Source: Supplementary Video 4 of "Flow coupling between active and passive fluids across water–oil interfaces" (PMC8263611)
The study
The authors confine a cell-free active fluid (microtubule bundles driven by kinesin motors) in a water-in-oil droplet, squeeze it between plates into a cylinder-like shape, and test how droplet geometry and the surrounding oil relate to flow inside.

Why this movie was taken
It tests a device whose ceiling is moved by hand to reshape the droplet in real time. White dots are fluorescent (Alexa 488) 3-µm tracer particles in the active fluid; the area outside the droplet is oil. The inset is a side-view schematic (ceiling grey, oil brown, droplet cyan, height in red). There are two parts, each with its own clock (h:min:s): ceiling lifted from 2 to 3 mm (00:50:18–00:50:38), and ceiling lowered from 3 to 2 mm (00:30:20–00:30:52). Droplet radius is about 2.0 mm at 2 mm height and 1.7 mm at 3 mm. Room light oversaturates the image while the ceiling is moved. The first frame reads 00:47:06 (under a title card), the last 00:36:14. Scale bar 1 mm.

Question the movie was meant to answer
Does changing the droplet's height change how the fluid inside moves, and if so, how and how soon?

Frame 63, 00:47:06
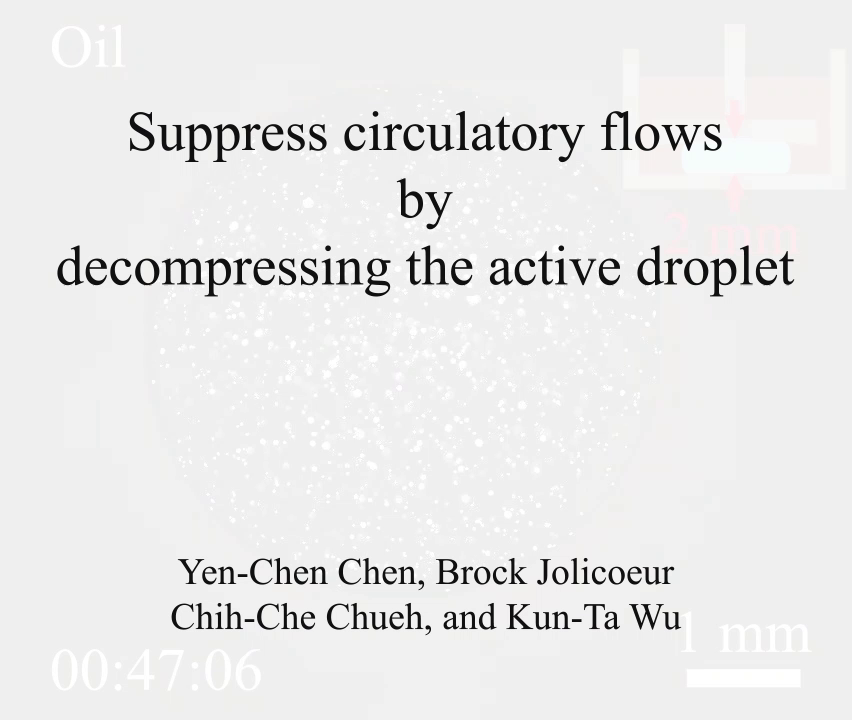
The active fluid here is a cell-free piece of cytoskeleton: microtubules gathered into bundles, crosslinked by kinesin motors. In this class of material, motor clusters burn ATP to walk along neighbouring microtubules and slide antiparallel ones apart, so bundles extend, buckle, break and re-form, stirring the surrounding water. Unconfined, that stirring is chaotic. In suitable confinement, the bundles can align along the boundary and their stresses add up to one droplet-wide circulation. The oil matters too, because it is dragged by the moving interface and resists it in turn.

The experiment changes only the shape of this confinement. Raising the ceiling should make the same volume of fluid taller and narrower while its motors and fuel stay the same, so a prompt change in flow would point to geometry rather than chemistry.

At 00:47:06, about three minutes before the lift, the droplet is still compressed to 2 mm, as the schematic indicates. The passive tracers are spread throughout a roughly round, millimetres-wide disc and are absent from the oil, so the active fluid is intact and well dispersed. The title implies that it is already circulating, but one still frame cannot show motion; the tracers' displacement in later frames must establish that.

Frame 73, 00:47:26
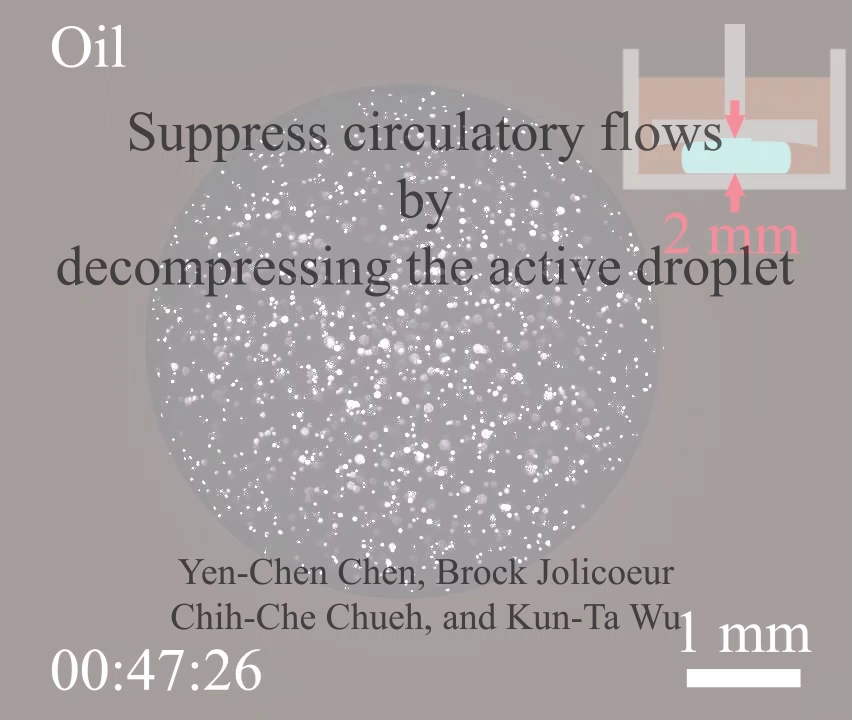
The active fluid is already circulating in the compressed droplet, which sets the baseline before the ceiling is lifted. Followed every four seconds, tracers in the outer half drift in the same direction, counterclockwise as seen here, at about 5–6 µm/s, while local flow averages roughly 9 µm/s. The flow is therefore not a rigid rotation: a droplet-wide swirl runs beneath smaller, wandering currents. Kinesin-driven sliding and buckling of the microtubule bundles is the likely engine, since the schematic ceiling does not move and local flow speeds of about 6–8 µm/s have been measured in the same class of fluid (PMC9630547).

A sustained swirl needs the bundles' stresses to favour one direction. Alignment along the boundary would do that, but no bundles are visible.

Sharp and blurred tracers lie side by side, which suggests that they occupy several depths and have not all settled to the floor. The clearer view comes from the title fading, not from a change in the active fluid.

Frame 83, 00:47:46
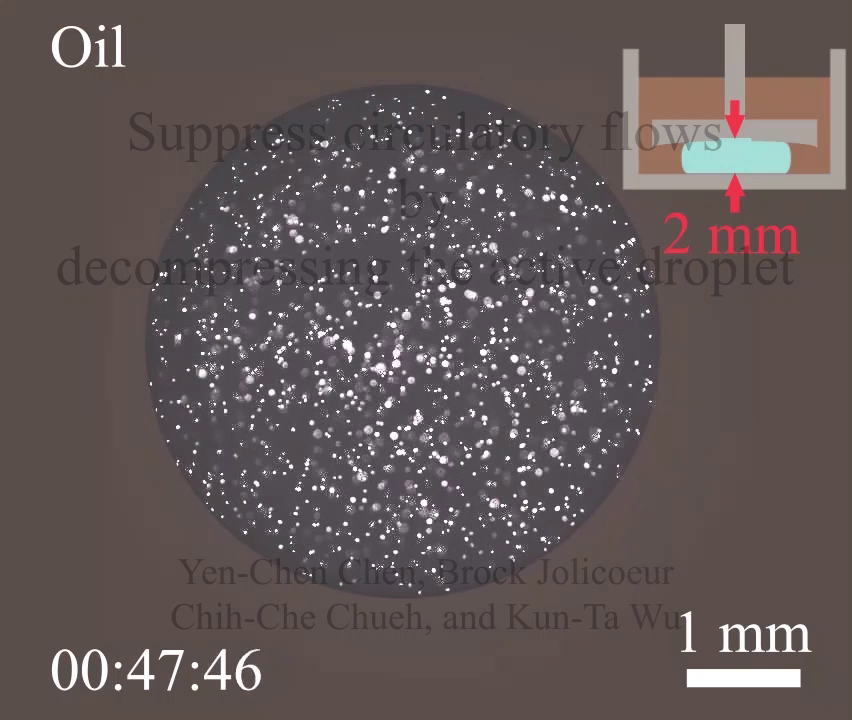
The counterclockwise circulation continues in the compressed droplet, with no sign of a change in regime. Over these 20 seconds the outer tracers keep drifting the same way at about 5 µm/s while the height stays at 2 mm, and the local flow still averages about 9 µm/s. With the ceiling still, stress from within, probably kinesin sliding microtubules in the bundles, remains the best explanation. Passive diffusion of 3-µm beads would be far too slow to shift the pattern sideways this much, and settling would not carry it around the droplet.

A full turn at the rim would take well over half an hour at this pace. Within 20 seconds each tracer moves only about 0.1 mm along the rim, while local currents shuffle it among its neighbours. The circulation is thus a slow bias shared by many tracers, and not an obvious spinning of the whole pattern.

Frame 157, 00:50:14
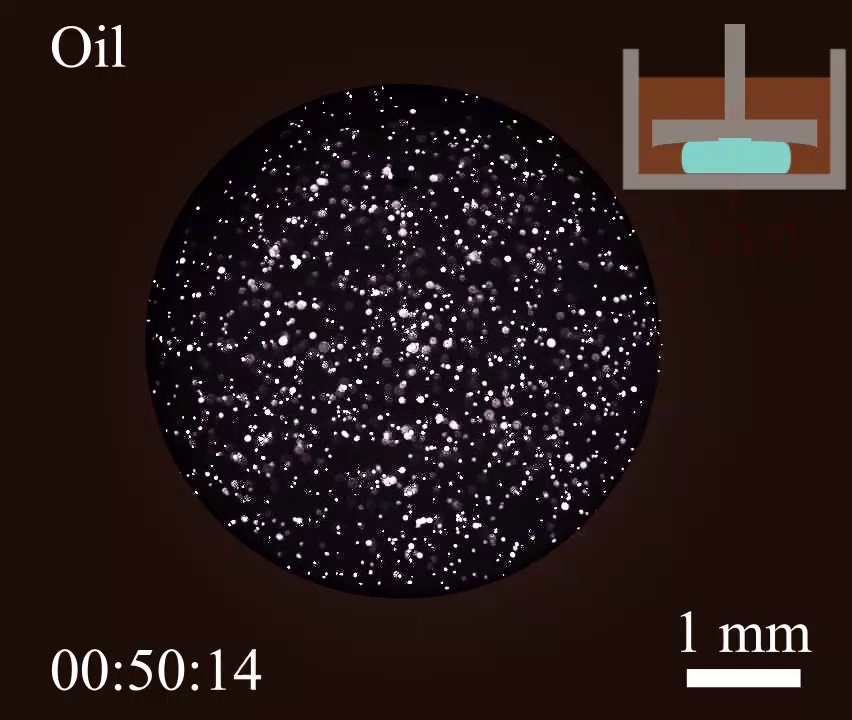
The compressed droplet holds one steady counterclockwise circulation right up to four seconds before the lift, which completes the baseline. Through these two and a half minutes tracers in the outer half move around the droplet at about 6–7 µm/s, and averaging over time leaves nearly every part of the rim flowing the same way. Local speeds stay near 9 µm/s, so the kinesin motors probably still have ATP and the fluid is not running down.

The direction does not waver while smaller currents come and go, as expected if the boundary continually re-imposes order on bundles that extend, buckle and break. In other confined microtubule systems, modelling suggests that fluid-mediated interactions can make one sense of rotation win spontaneously (PMC8452819).

Tracers at different depths remain dispersed, with no lasting clump or cleared zone, as expected if stirring outpaces settling. Any change after the lift can now be judged against a coherent swirl and not merely against motion.

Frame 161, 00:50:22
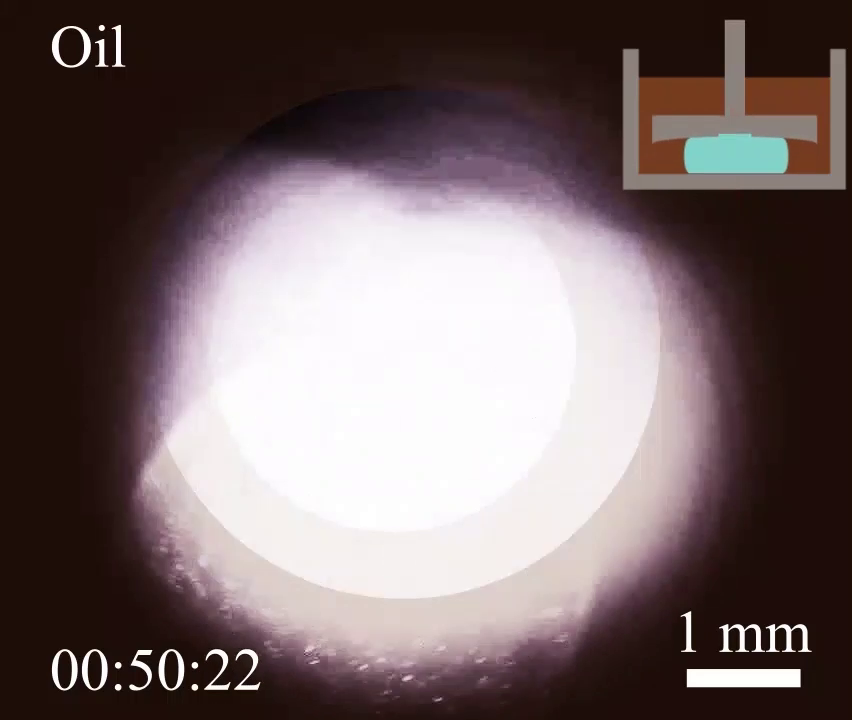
The droplet is now being moved and reshaped by the hand-lifted ceiling, which for the moment overrides the motor-driven circulation. At 00:50:18 the tracers have shifted toward one side as a body by about 0.7 mm in four seconds, leaving the opposite margin empty. That is over 150 µm/s, far above the roughly 9 µm/s of the flow before the lift, so the droplet was probably dragged or the chamber nudged. The tracers have not visibly leaked into the oil.

The sharp circle stayed put while the tracers crossed it, so it is probably a drawn overlay and not the oil interface.

By 00:50:22 room light hides the interior, and only displaced, streaked tracers near one edge remain visible. The schematic shows a taller, narrower droplet, but the active flow's response cannot yet be judged.

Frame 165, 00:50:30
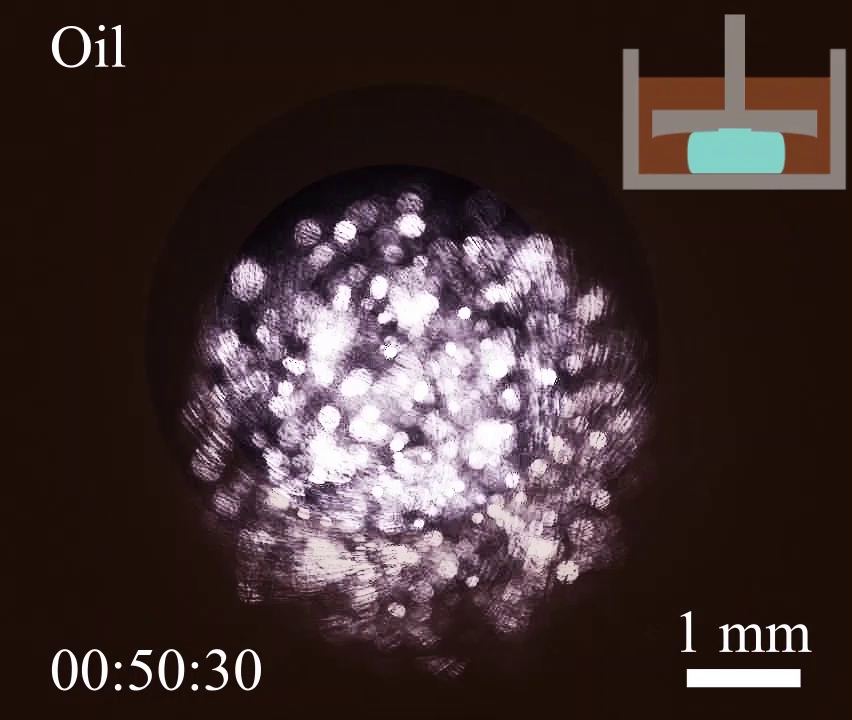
The active fluid has survived the pull in one piece, but it is still being reshaped, so its flow is not yet a response to a settled new geometry. Room light hides the interior at 00:50:26. When the tracers reappear at 00:50:30, they remain together in one droplet, offset by well over half a millimetre from where they began, and none has visibly escaped into the oil.

Nearly all are now large, blurred discs, which fits fluid drawn up out of the focal plane as the schematic ceiling rises, although a shifted focus would look the same. That blur widens the apparent droplet to about 4 mm, so the expected narrowing cannot be measured. Tracers near the rim are stretched, but optics or handling could cause this; it does not show circulation.

Brightness steps at two fixed concentric circles while the tracers straddle them, so these are probably display masks and say nothing about the droplet's own edge.

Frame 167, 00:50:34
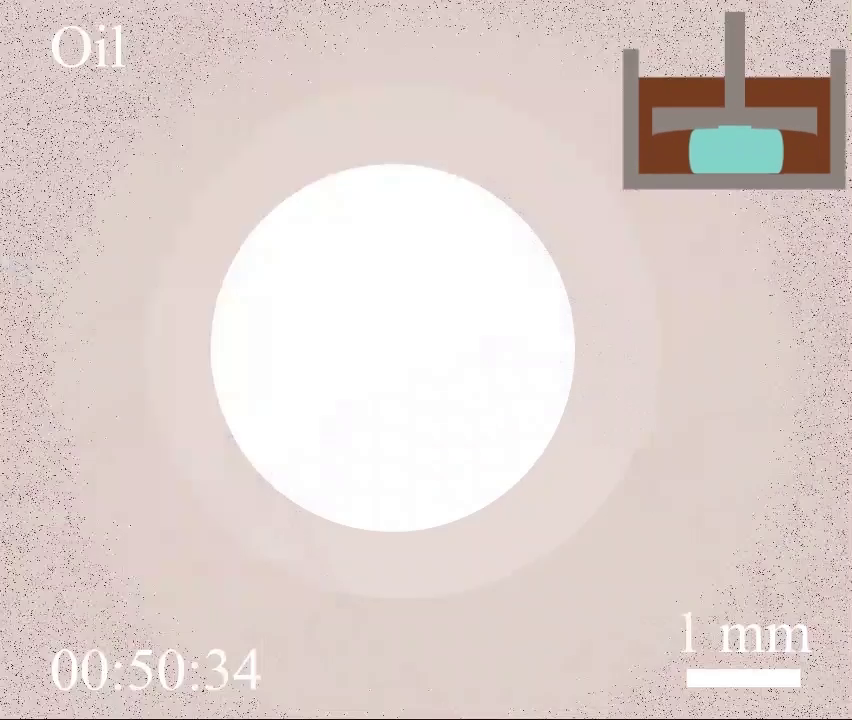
The droplet is still being pulled taller and narrower: by 00:50:34 the schematic ceiling has risen slightly further and the droplet beneath it has drawn in slightly. Room light swamps the tracers, so this frame cannot show whether the active fluid is circulating, and their disappearance does not mean that the flow has stopped.

A 1-mm lift over 20 seconds averages about 50 µm/s, probably faster than the kinesin-driven flow. The imposed stretching may therefore be reorienting or breaking microtubule bundles, which the motors would then have to rebuild into a network suited to the new shape. That is a guess, as no bundles are visible.

The sharp central disc is not the droplet's edge: it lies on the same fixed circle as before. Its radius of about 1.6 mm is close to the 1.7 mm expected at 3 mm height, so the mask was probably set for the final droplet, and it cannot serve as evidence of narrowing.

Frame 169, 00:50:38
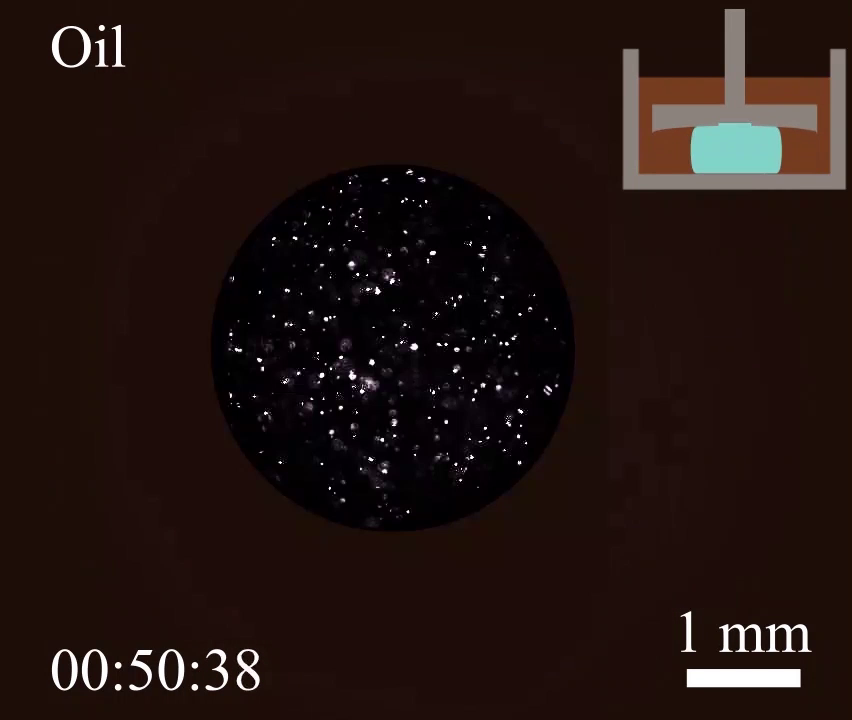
The active fluid has reached its new confinement: the lift ends at 00:50:38, and the motors now work in a droplet that is taller and narrower. The tracers occupy a round region about 1.5–1.6 mm in radius, thinning out just inside the fixed circle. Since tracers crossed that circle eight seconds ago, their absence outside it now supports real narrowing and recentring, although the mask could hide faint ones. Sharp and blurred tracers are again mixed throughout, so the fluid stayed dispersed and was not visibly torn or leaked into the oil.

Shape has changed within 20 seconds, too briefly for much change in ATP or motor number, so a prompt flow change would implicate geometry or the disturbance of lifting. Bundles probably need time to reorganise. A few tracers appear doubled or streaked, but without a shared sense around the droplet; optics or residual motion could explain this. Whether circulation persists must come from the settled frames that follow.

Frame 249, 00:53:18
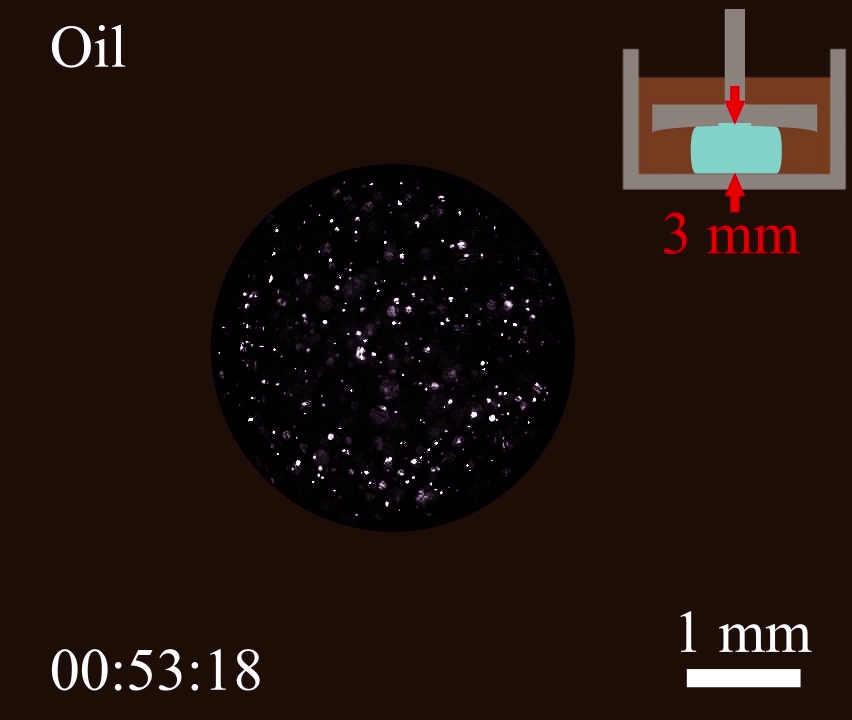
The lift has broken the coherent circulation without stopping the motors. From the first readable seconds after 00:50:38 the counterclockwise drift is gone: for about half a minute parts of the rim move in opposite directions and the average around it is near zero. Local flow still runs at about 10 µm/s, as fast as before the lift. Kinesin is therefore probably sliding microtubules as vigorously as ever, while the bundles no longer pull the fluid in one agreed direction.

From about 00:51:14 the rim drifts mostly the other way, clockwise, at up to 7–8 µm/s, but this fades to about 1 µm/s near 00:52:30 before partly recovering. Motion left over from the lift should die away within seconds in a watery droplet this small, so these are probably fresh, motor-driven currents. They come and go, unlike the steady swirl at 2 mm.

Blurred, bright groups of tracers form and disperse, which may mean that the flow also moves them between depths. Doubled tracers persist long after the lift, so optics fits them better than residual motion.

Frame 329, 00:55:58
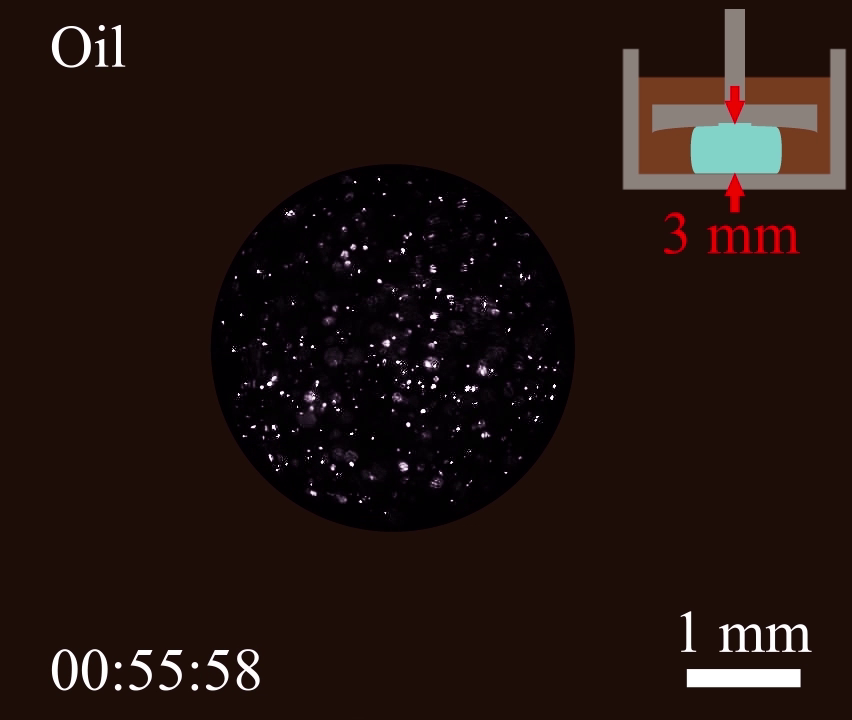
The motors keep the taller droplet stirred more than five minutes after the lift, but its flow stays poorly organised. Local speeds average about 11–12 µm/s, slightly above the 2-mm baseline, so the lost counterclockwise circulation is not a loss of drive. Around the rim the balance is weakly clockwise, about 4–6 µm/s for much of this interval, and falls to about 1 µm/s around 00:55:15. Averaged over a couple of minutes, some stretches of rim still run against the rest.

The fluid therefore has a partial, wavering swirl opposite to the earlier one, which suggests that no direction is firmly selected at this height. The lift took the height from about equal to the radius to nearly twice it, which may leave bundles freer to push in competing directions, including vertically. That remains a guess, as no bundles are visible.

A bright group near one margin at 00:55:34 has broken up or left focus by 00:55:58, as expected if the flow carries tracers apart or between depths.

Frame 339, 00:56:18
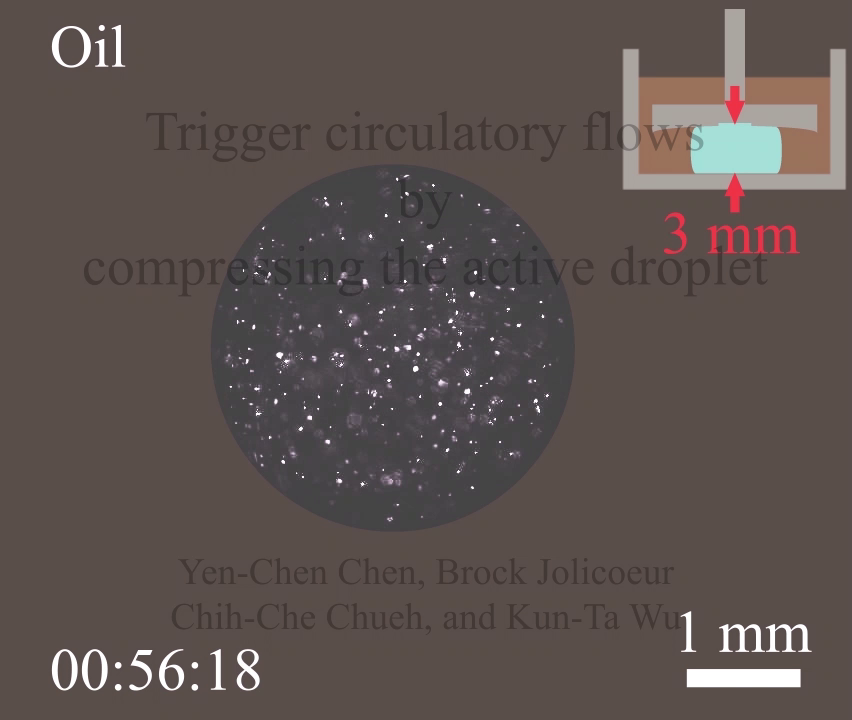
The 3-mm droplet briefly pulls itself into a clockwise swirl as this first experiment nears its end. For about the first 16 seconds after 00:55:58, tracers all around the rim move the same way at about 12–13 µm/s, opposite in sense to the circulation at 2 mm and faster than it. By 00:56:18 this has slackened to about 6 µm/s and become uneven. Local flow averages about 13 µm/s, so the kinesin motors still have ATP to spend.

A tall droplet can therefore circulate for a moment; what it seems to lack is the ability to hold one direction. Perhaps chance alignment of bundles along the rim sets up a swirl that competing pushes, some of them vertical, soon undo. That is a guess.

The incoming title says compression will trigger circulation, so the authors treat the tall state as non-circulating. The ceiling has not moved yet: the veil is the title fading in, and the lowering test runs on its own clock.

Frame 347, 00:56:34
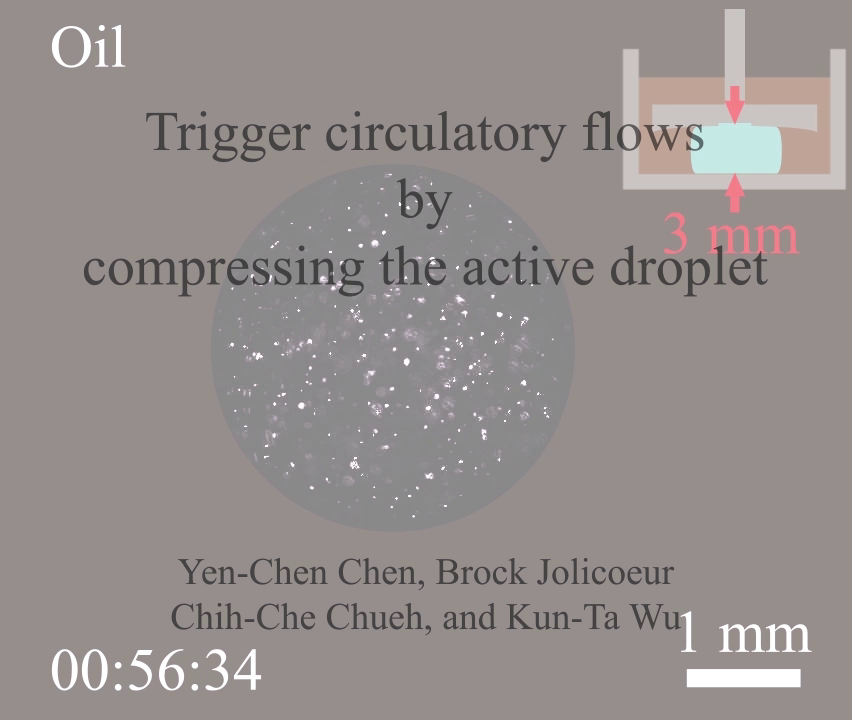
The clockwise swirl dies down over these last 16 seconds while the motors keep the 3-mm droplet moving. Drift around the rim drops from about 7 µm/s to zero, with neighbouring stretches of rim turning against each other by 00:56:34, yet local flow still averages about 11 µm/s. The collapse is therefore one of coordination: bundles are probably still extending, but their pushes again cancel around the droplet.

One bright tracer near the middle drifts only about 0.1 mm throughout, roughly 6 µm/s, while many others swap neighbours or go in and out of focus. Such uneven pace suits kinesin-driven stirring.

The schematic height is unchanged, and the veil is only the incoming title, so compression has not begun. The tall state ends with active, well-dispersed fluid, so its lack of steady circulation is unlikely to reflect exhausted ATP.

